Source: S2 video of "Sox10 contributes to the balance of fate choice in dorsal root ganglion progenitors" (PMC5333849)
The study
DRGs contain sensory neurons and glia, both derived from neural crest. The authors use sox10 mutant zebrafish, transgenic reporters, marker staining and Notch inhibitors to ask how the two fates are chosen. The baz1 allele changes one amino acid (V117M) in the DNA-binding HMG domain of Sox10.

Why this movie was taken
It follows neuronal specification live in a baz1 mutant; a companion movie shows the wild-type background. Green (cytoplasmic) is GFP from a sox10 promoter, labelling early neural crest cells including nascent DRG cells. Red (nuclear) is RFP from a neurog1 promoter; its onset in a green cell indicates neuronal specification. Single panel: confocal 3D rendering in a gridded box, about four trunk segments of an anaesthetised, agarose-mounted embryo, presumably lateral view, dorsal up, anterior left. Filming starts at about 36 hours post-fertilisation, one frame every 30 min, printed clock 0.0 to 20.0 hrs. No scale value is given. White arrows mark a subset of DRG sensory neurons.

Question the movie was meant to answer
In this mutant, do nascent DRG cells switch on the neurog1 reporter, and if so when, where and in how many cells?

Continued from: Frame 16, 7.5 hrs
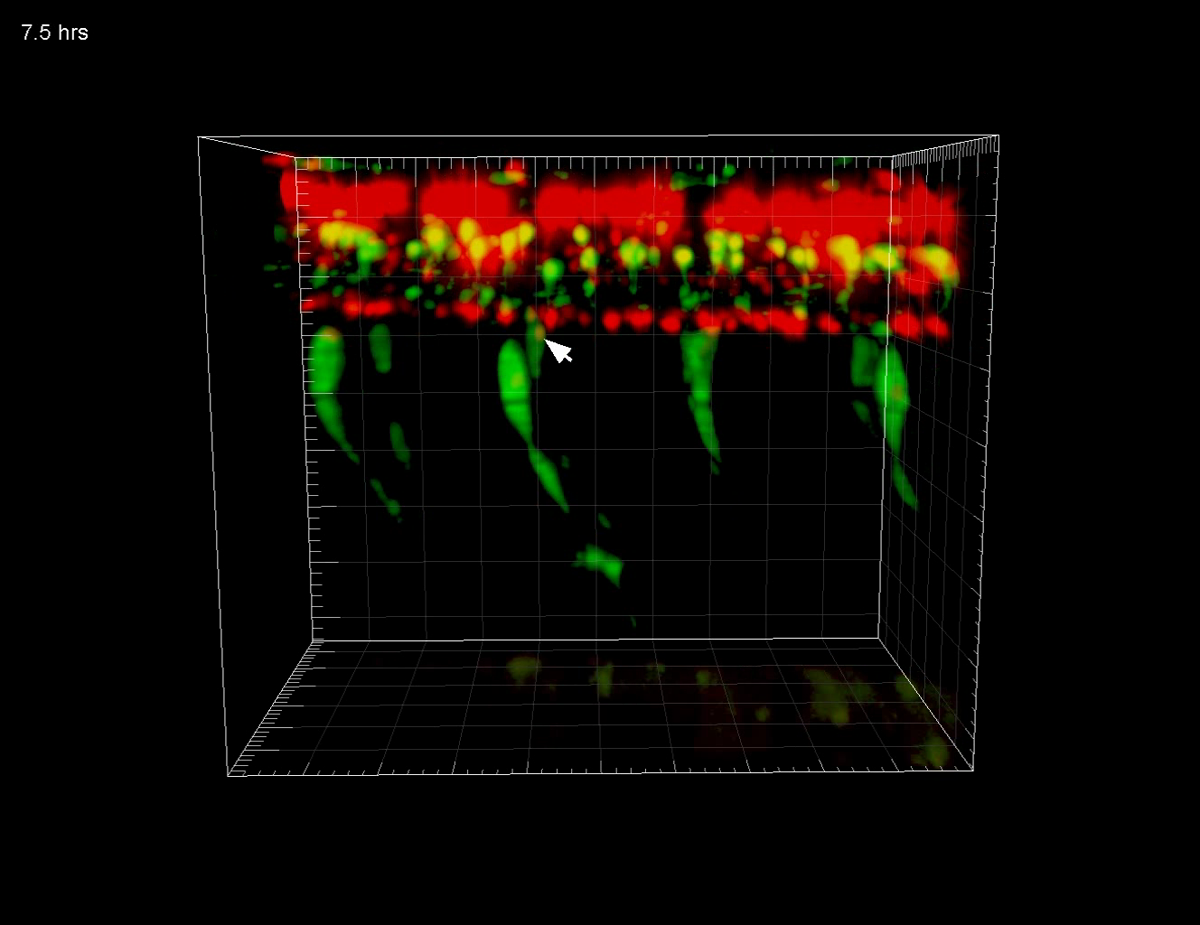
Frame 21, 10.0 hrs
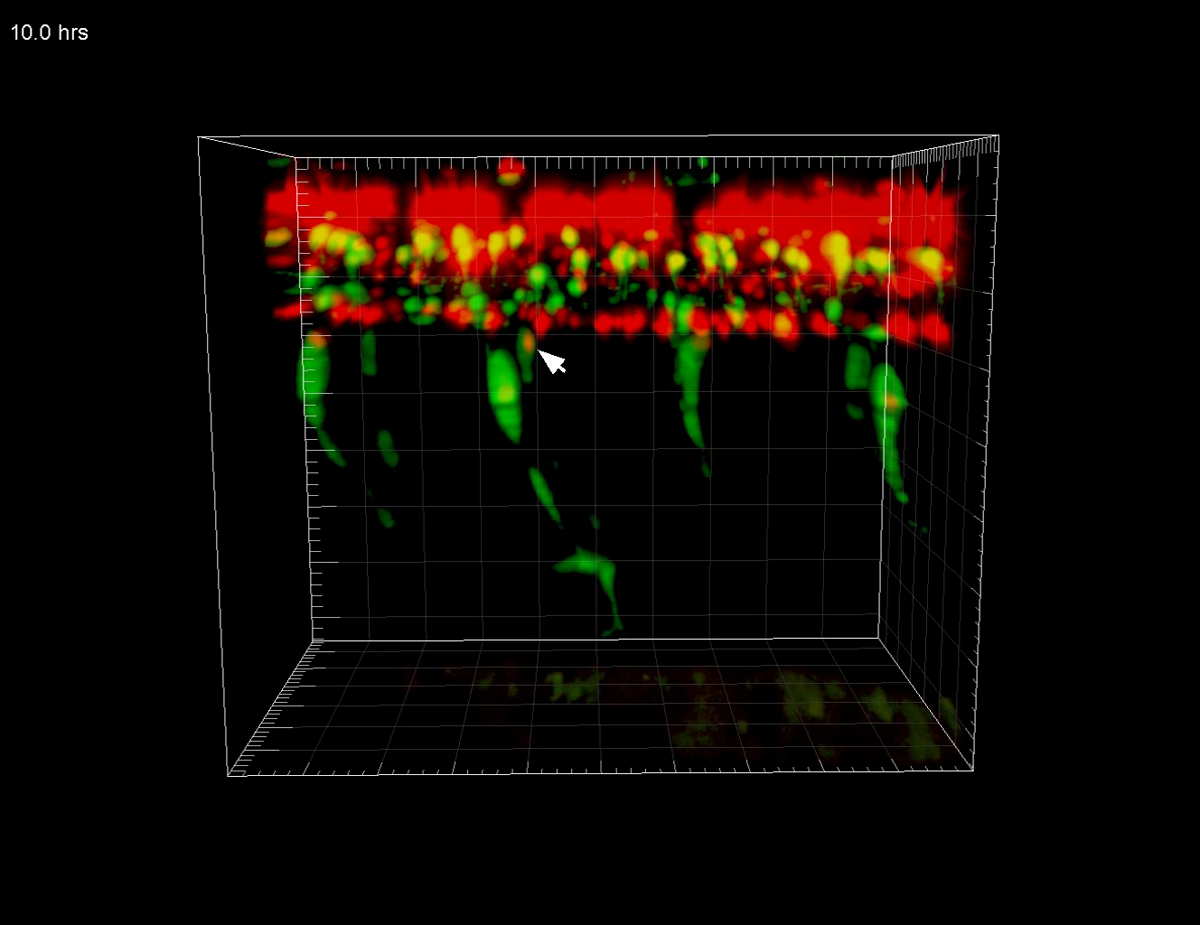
At about 46 hpf, V117M mutant DRG progenitors are moving further into the sensory neuron programme, with neurog1:RFP building up gradually in several segments. The arrowed cell's patch strengthens over successive time points into a compact, nucleus-like spot. Those at the first near-side mass's dorsal edge, within the second and midway down the fourth also brighten and broadly keep their place in their groups. This supports the early tints as real reporter. The third group's dorsal RFP still abuts the cord row. Each group shows about one patch, consistent with Notch-type restraint but not a test of it; the rest remain sox10:GFP-only, either uncommitted or glial-biased.

Ventral crest cells keep changing contacts. The second near-side chain loses its link to the DRG mass at about 8.5 hrs; its cell briefly rounds, then elongates again. The deepest cell grows a long ventral process while keeping its rostral one, so any stall was at most temporary. The first segment's deepest cell remains a compact body at 10.0 hrs, so it did not simply die at 6.5 hrs. The fourth's ventral cell, rejoined to its mass since 7.5 hrs, is breaking into small pieces at its far end.

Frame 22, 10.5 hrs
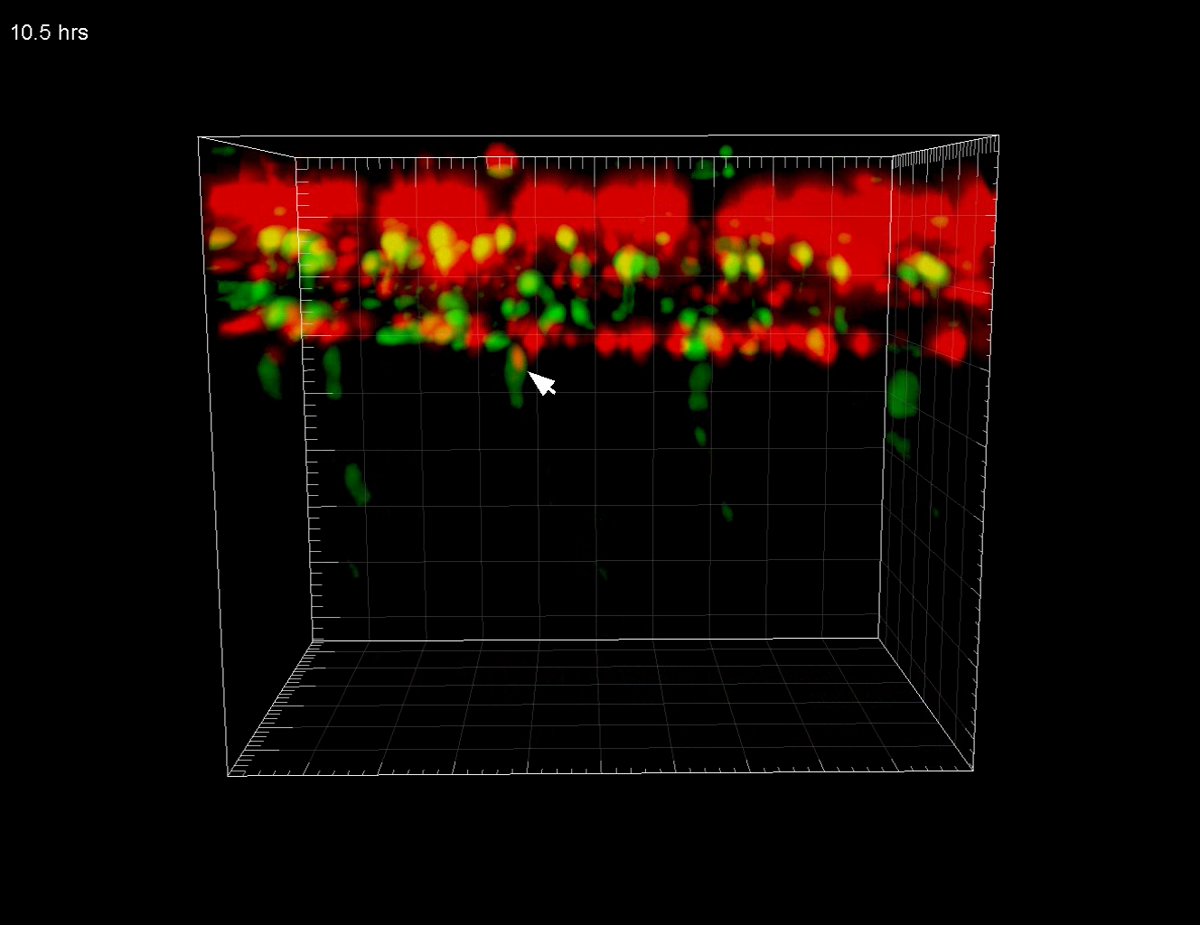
The arrowed progenitor remains in the sensory neuron programme: its neurog1:RFP spot stays lodged near the dorsal edge of the second segment's deeper group as that group shifts, again what a nucleus within the DRG would do. It looks slightly larger, but the tissue has moved closer, so this need not mean more reporter.

As at 7.0 hrs, the embryo has probably moved toward the viewer: cord cells spread apart while the near-side masses of the second to fourth segments and the second's ventral cells vanish together, so this is not sudden crest death. Their RFP cannot be scored now. A dim remnant of the first near-side mass keeps faint RFP at its dorsal tip. The deeper groups of the first, third and fourth segments show no clear RFP, so detectable specification remains uneven.

Ventral cells below the first segment's deeper group move with it, suggesting they belong to that probably contralateral stream rather than to the near-side chain.

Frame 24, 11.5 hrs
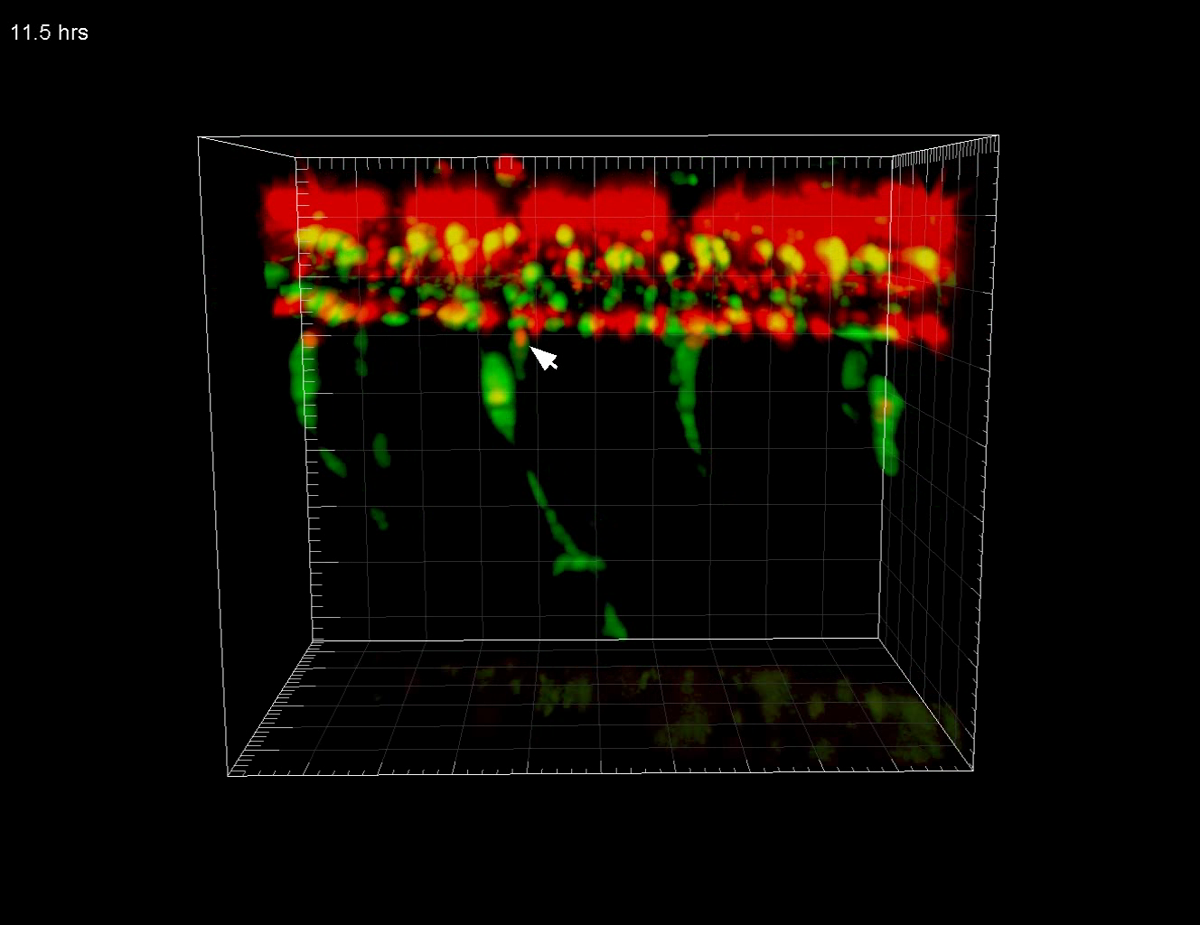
V117M mutant DRG progenitors have kept advancing along the sensory neuron route while several were out of view. Little changes until 11.0 hrs; by 11.5 hrs the near-side streams are back and the cord cells have moved together again, confirming displacement rather than death. The first near-side mass now carries a clear neurog1:RFP spot at its dorsal tip, and the second and fourth hold compact spots surrounded by sox10:GFP, well below the cord row and so probably nuclei of DRG cells. Each of these two now has a dimmer lobe beside its main spot, which could be a second nucleus or a change of nuclear shape. The arrowed deeper cell also keeps its RFP. The main signals began before this interval, so their progress is probably reporter accumulation. The third group's RFP still abuts the cord.

Ventrally, the second segment's crest forms a thin, beaded strand reaching the deep cell with its transverse processes, with a separate GFP-positive piece beyond, either another cell or part of its ventral process. The fourth's ventral cell, fraying at 10.0 hrs, has not returned with its mass: it may have retracted, died or lost GFP. The first segment's two deeper ventral pieces again shift with the deeper group, supporting their assignment to that stream.

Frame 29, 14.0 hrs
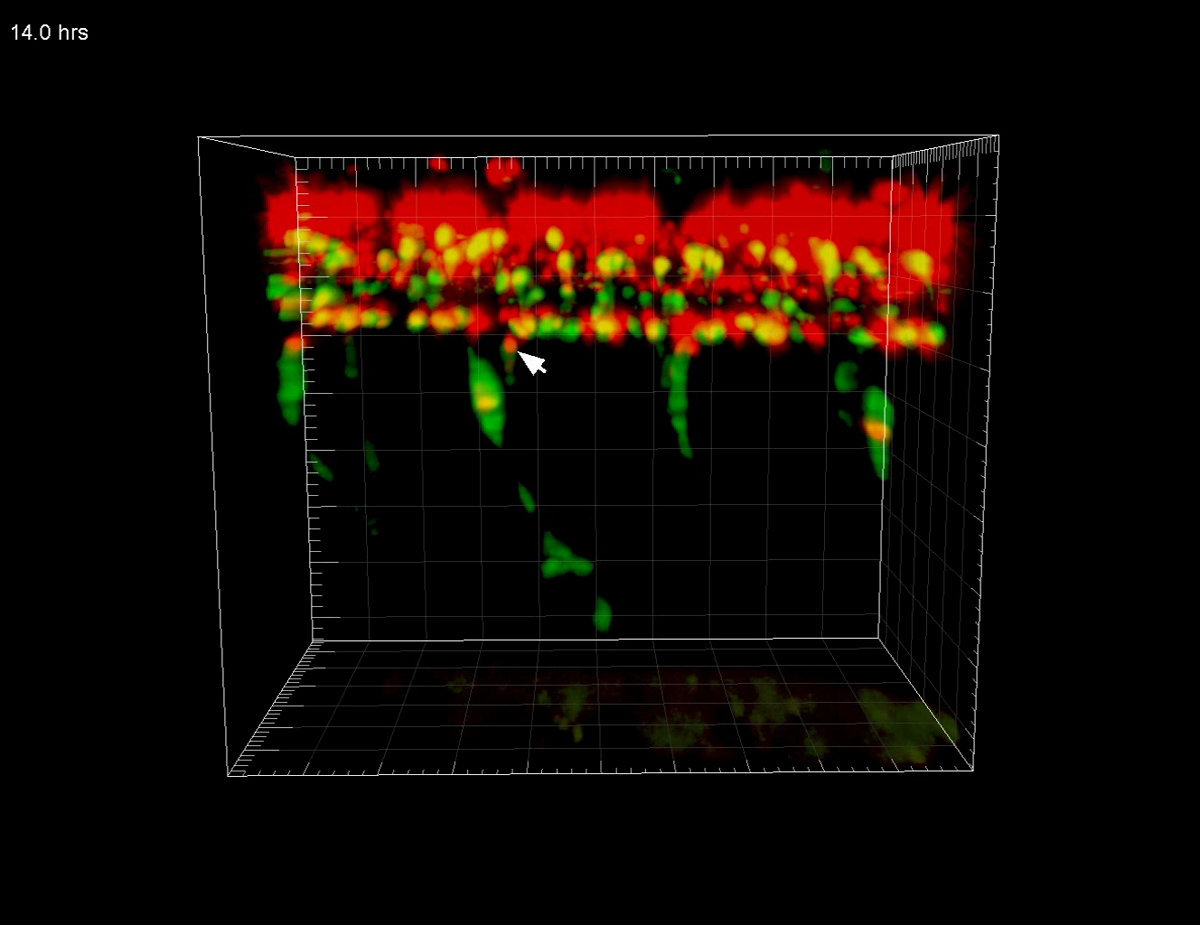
By about 50 hpf, V117M progenitors are both deepening their sensory commitment and being joined by new recruits. The embryo stays nearly in place, so brightness is more comparable here. In the second segment's deeper group, faint neurog1:RFP appears just ventral to the arrowed cell by about 12.5 hrs and persists. A small RFP spot arises along the third group's rostral edge from 12.0 hrs, clear of the cord row. In the second near-side mass, the dimmer lobe strengthens beside the bright nucleus, favouring two neurons. The fourth's RFP has two lobes at 12.0 and 12.5 hrs, then one bright band; a division, a second cell or a nucleus moving during the scan could do this. The first deeper group gains faint RFP at its dorsal tip by 14.0 hrs, though it lies close to the cord; the fourth's shows none.

The first mass's dorsal tip and the arrowed cell brighten while GFP around them dims. In other crest lineages Sox10 is downregulated while its stable GFP lingers (PMC3601810), so slow dilution is possible.

Ventrally, the second segment's beaded strand parts by about 12.5 hrs, leaving a short spindle above. The deep cell gains a dorsal process, and the piece beyond becomes compact, favouring a separate cell. The first segment's deeper ventral cells fade, through GFP loss or movement in depth.

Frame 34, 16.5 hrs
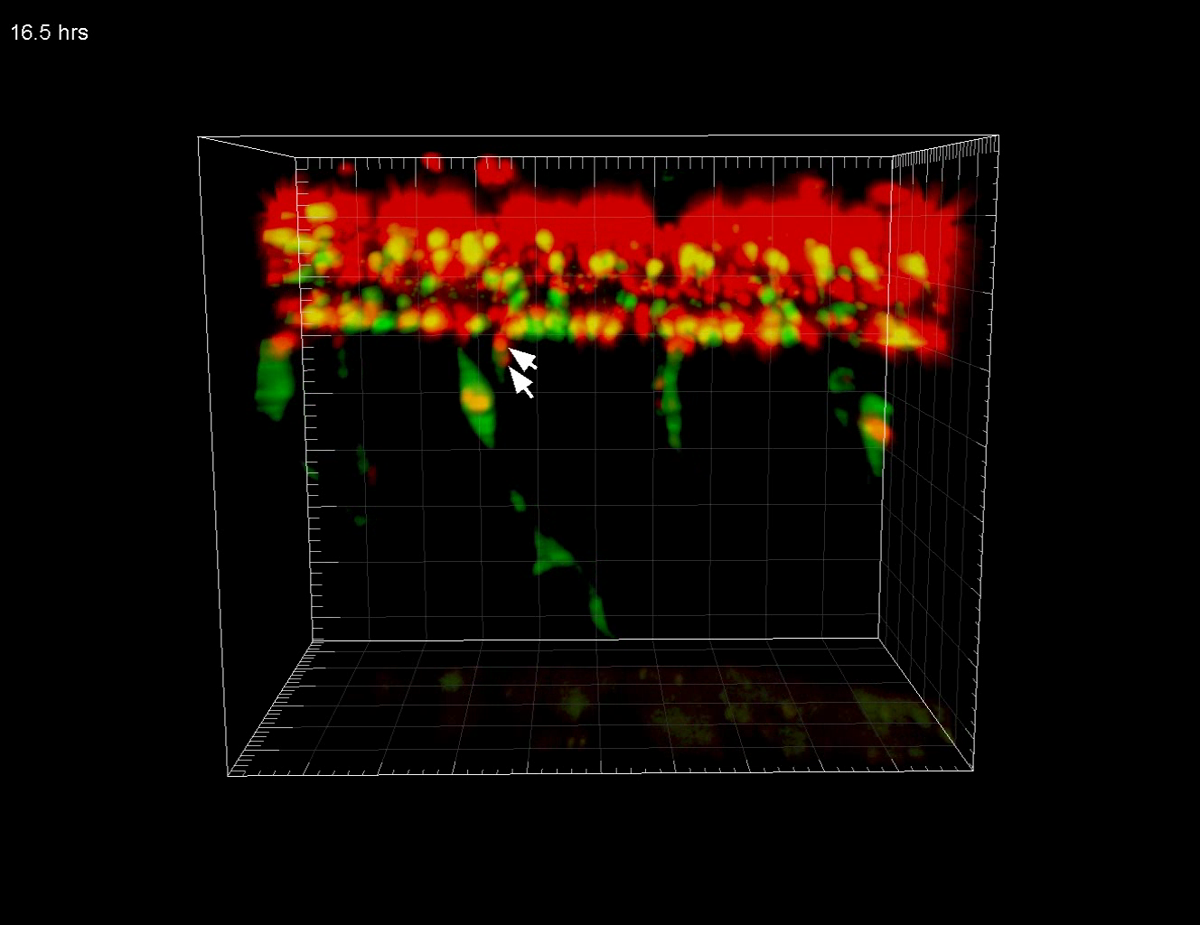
At about 52.5 hpf, sensory recruitment is spreading across the V117M ganglia, with more than one neuron in several. In the second segment's deeper DRG, a second arrow at 15.0 hrs marks the neurog1:RFP just ventral to the first cell, and it strengthens while sox10:GFP there stays faint. A neighbour may have escaped Notch-type restraint, or a specified cell may have divided, but no division is visible. In the second near-side mass the RFP widens and resolves into two touching bright lobes by 16.0 hrs, probably two nuclei.

In the third group the rostral spot brightens and moves ventrally, a second spot appears below it from 15.5 hrs, and faint spots arise within the main strand at 15.5 hrs and near its ventral tip at 16.0 hrs. The fourth deeper group, where a pocket had opened in the GFP, begins to fill with faint RFP at 15.5 to 16.0 hrs. The first deeper group's dorsal RFP also strengthens. Reporter detection is thus staggered between groups.

A faint RFP spot beside the first segment's deeper ventral cells, present since 16.0 hrs, is too tentative to assign. Ventrally, the second segment's deep cell withdraws its caudal arm, while the piece beyond elongates dorsoventrally, further supporting a separate cell.

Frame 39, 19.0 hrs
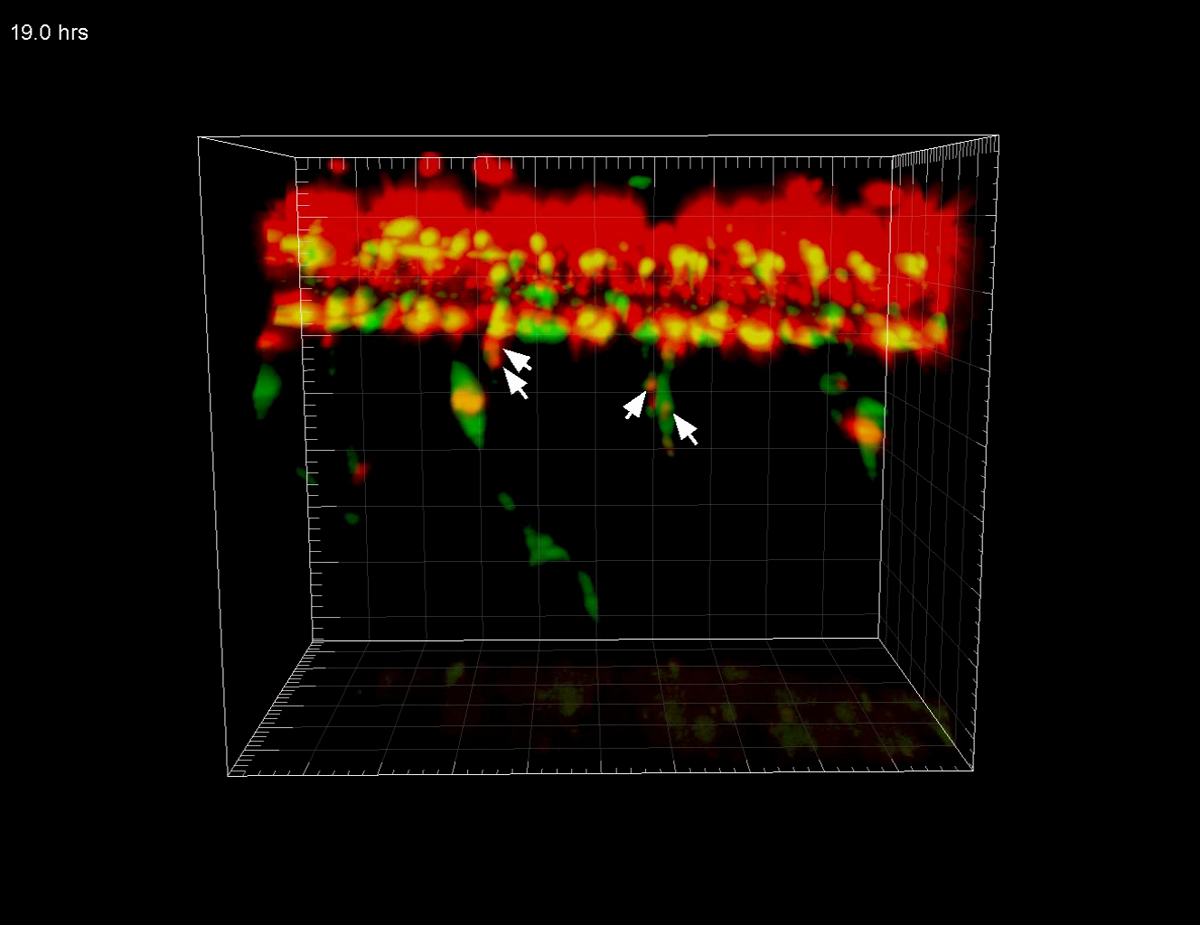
By about 55 hpf, nearly every V117M ganglion in view holds at least one neurog1:RFP-positive cell, so the earlier unevenness partly reflected timing. The authors' arrows mark the third group's rostral RFP from 17.5 hrs and the spot within its main strand from 18.0 hrs, where it has been building since 15.5 hrs; the fainter spot near the ventral tip also strengthens. The fourth deeper group's spot brightens steadily, and an RFP-rich lobe spreads rostrally from the fourth near-side nucleus, perhaps a second neuron. Late recruitment may reflect slow neurog1 induction by weakened Sox10 or release from Notch restraint, but zebrafish DRGs normally add neurons progressively, so it need not be abnormal.

The second segment's arrowed pair brightens, with little sox10:GFP left, and the RFP at the dorsal tip of the first deeper group is now compact. The RFP spot beside the first segment's deeper ventral cells persists and strengthens, so it is real signal, possibly a misplaced neuron. The first near-side mass shrinks and parts from its RFP-positive tip. It has drifted to the rostral edge of the imaged volume, so clipping is as likely as GFP loss or separation.

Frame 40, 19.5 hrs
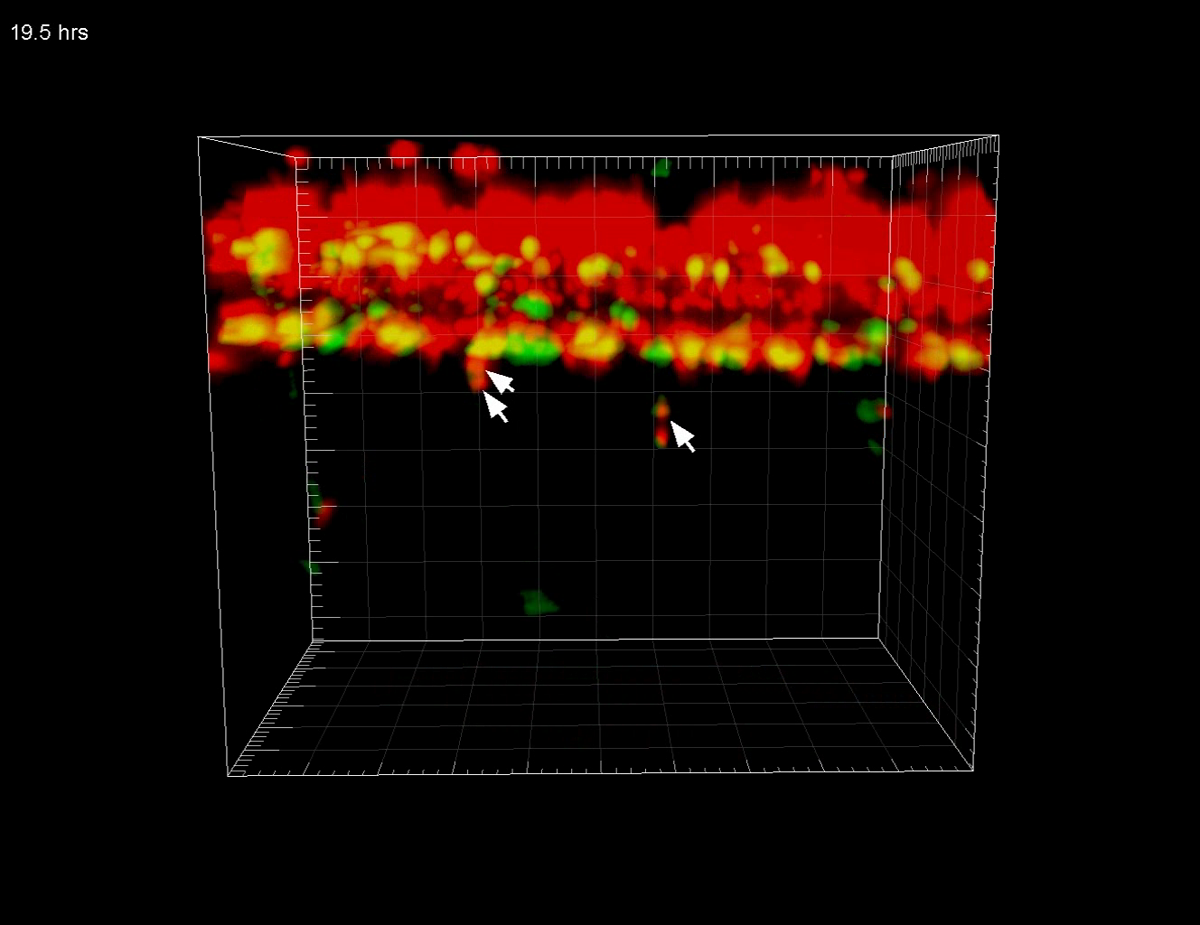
The embryo has probably shifted toward the viewer again, so the V117M ganglia have not suddenly lost their neurons. Cord cells spread apart at both ends as the near-side masses of the first, second and fourth segments and the third segment's main strand vanish together; their neurog1:RFP cannot be scored now.

The deeper ganglia keep their specified cells. The second segment's arrowed pair persists with little sox10:GFP, the fourth's small RFP spot stays with its group, and the RFP at the dorsal tip of the first deeper group shifts together with its GFP remnant, as a cell of that ganglion would. In the third, two RFP spots lie one above the other, shifted as expected for the earlier rostral pair. Because the main strand has gone and they have not, the pair and the strand probably belong to DRGs on opposite sides, so the remaining arrow may not mark the same cell as before.

Ventrally, the first segment's RFP spot moves with the adjacent deeper crest cells, strengthening their association and a possible misplaced neuron. The second's three-cornered cell dims but remains, so it probably lies deeper than its vanished neighbours.

